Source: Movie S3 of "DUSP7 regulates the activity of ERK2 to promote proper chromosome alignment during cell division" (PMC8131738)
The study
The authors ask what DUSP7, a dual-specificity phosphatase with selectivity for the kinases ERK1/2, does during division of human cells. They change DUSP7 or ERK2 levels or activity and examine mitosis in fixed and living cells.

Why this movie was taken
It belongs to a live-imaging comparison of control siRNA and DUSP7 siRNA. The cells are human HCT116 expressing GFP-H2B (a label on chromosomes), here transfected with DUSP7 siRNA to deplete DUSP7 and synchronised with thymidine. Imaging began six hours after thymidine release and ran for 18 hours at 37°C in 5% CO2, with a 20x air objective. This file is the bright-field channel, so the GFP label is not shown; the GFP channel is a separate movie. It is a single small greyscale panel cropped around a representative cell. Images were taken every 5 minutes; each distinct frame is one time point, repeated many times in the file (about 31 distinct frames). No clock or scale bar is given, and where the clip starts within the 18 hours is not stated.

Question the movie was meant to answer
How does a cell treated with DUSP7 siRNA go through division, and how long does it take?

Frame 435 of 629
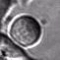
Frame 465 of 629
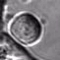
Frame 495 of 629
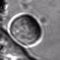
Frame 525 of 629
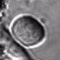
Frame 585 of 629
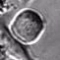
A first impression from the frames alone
The spindle may tip out of the imaging plane before anaphase and back into it within one interval at anaphase. Frames show the cell lengthened parallel to the lower contact at 90 to 95 minutes, then lengthened away from that contact at 100 minutes. The notes on H2B record an edge-on bar at 80 minutes, a face-on ring or disc at 85 to 95, and two masses separated in the plane at 100. Taken together, the simplest inference is a spindle that stands roughly along the optical axis and then swings flat within 5 minutes as anaphase starts. That would be a large late reorientation. It also means the earlier lateral lengthening did not predict the division axis, contrary to the usual long-axis tendency of dividing cells.

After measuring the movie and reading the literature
Chromosome plate seems to tip before splitting
In the one DUSP7-depleted cell filmed, the chromosomes formed a bar, then a ring five minutes later, then a tilted shape before separating, which most likely shows a plate rotating in depth, although loosening and re-forming of the plate cannot be ruled out from a single plane.

The limits come first. This is one treated cell and one control cell, in one focal plane, without spindle poles. The most direct image test available, whether the ring is a plate seen face-on or a loose hollow ball of chromosomes, did not decide: both fit equally at 85 min and the ball is slightly better at 90 min.

What is seen. The rounded cell is longest parallel to its lower-left contact at 90-95 min (aspect ratio 1.18 and 1.14) and longest about 90 degrees away from that at 100 min (1.08). The angles hold over 27 contour settings, though the last elongation is no larger than contour error in some earlier frames. In the companion film the chromosomes form a bar at 80 min, a ring of the same diameter at 85, an ellipse at 95 and two masses at 100. Total signal is steady, and the films show no splice.

What this most likely means. A plate rotating in depth accounts for the matching lengths, fits best at 80 and 95 min, and beats a plate simply widening in place at all four times. If it is a plate, its normal lay about 57 degrees from the viewing axis at 80 min, 0-30 at 85, about 35 at 90 and 50 at 95. I put rotation at about 70 percent and dispersal with re-forming at about 22 percent.

What the first reading got wrong. The return was probably not one swing to flat. The plate was already half tipped at 95 min, near the direction in which the chromosomes later parted, and the broad masses and short projected separation suggest an oblique anaphase. Nor is the long-axis rule tested: cell height is unknown and a neighbour flattens the cell.

Untested: whether spindle or whole cell turned, why, and any role of DUSP7. The control cell held its bar and divided along its normal, but 0 of 1 against 1 of 1 shows no effect.

The source paper prints the sequence in Figure 2J, and the text I read uses it only for mitotic delay. Figure S4 counts misalignment, not orientation. Rotation of this kind is known: PMC6320846 filmed plates that seemed to disperse, traced them to tilted spindles, and found it in 12 percent of untreated HeLa cells. Ras-ERK activation also gives unstable, tilted spindles. What remains is a plausible single example, and a caution that a ring in one plane need not mean misaligned chromosomes.

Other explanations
1. Plate loosening or chromosome dispersal, then reforming (~22%, raised). For: hollow ball equals or beats the plate at 85 and 90 min; the paper reports misalignment. Against: it must disperse and regain order within 5-15 min; ball fits worse at 80 and 95 min (.067 and .061 against .053 and .050), a modest margin; in-place widening fits worse throughout.
2. Whole cell rolling (compatible with plate rotation; ~25% as its mechanism). For: chromatin moved ~4 px and cell ~2 px at 80 min, cell ~4 px at 100 min. Against: neighbour contact and adjacent dot persist. No internal marker.
3. Focus or display artefact (~4%). Against: conserved signal, sharp outline.
4. Splice or mixed cells (<3%). Against: same times and images in Figure 2J, continuous surroundings.
5. Full flip to flat in the last 5 min, as first written (~15%). Against: already ~50 deg tilted at 95 min; broad masses and short separation at 100. Weakness: an earlier anaphase moment or a mirror-image tilt could mimic this; the axis was not measured in 3D.

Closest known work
NEAREST: PMC6320846 (opened). HeLa S3 filmed every 5 min; aligned chromosomes seemed to disperse again, and gamma-tubulin staining showed poles in different focal planes, scored as spindle rotation: 12% of controls (n=34 stated for controls), 26% and 20% with A83-01 and SU4312, with M-phase delay. Same appearance and interval. What is left as new here: only one HCT116 cell under DUSP7 siRNA and a rough tilt course.
PMC7614879 (opened): Ras-ERK activation in MCF10A, unstable spindles tilted >30 deg in X-Z; some controls transiently tilted; MEK inhibitor reversed monolayer orientation. Same pathway direction; different perturbation and true X-Z imaging.
PMC7758162 (opened): HEK IP3R knockout, metaphase plate rotates, out-of-plane division. Different gene and line.
PMC12193269 (opened): prometaphase long axis predicts orientation in HeLa and 3T3; bears only on the shape claim.
PMC11194556 (abstract only): short-axis spindle corrected by whole-cell rotation in C. elegans; later stage.

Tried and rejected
First contouring failed on several frames touching the neighbour before 70 min; those values are not used. First angles were y-down and were converted; a check recomputed them. My first disc fit allowed thickness only up to 7 px, so it could not test loosening; a check added wide slabs and hollow balls, and the ball tied at 85 and won slightly at 90 min, so I lowered the rotation probability. The disc fit reads 70, not 90, for the control plate, so it under-reads near edge-on. Drift and dot tracking cannot separate cell rolling from spindle turning.

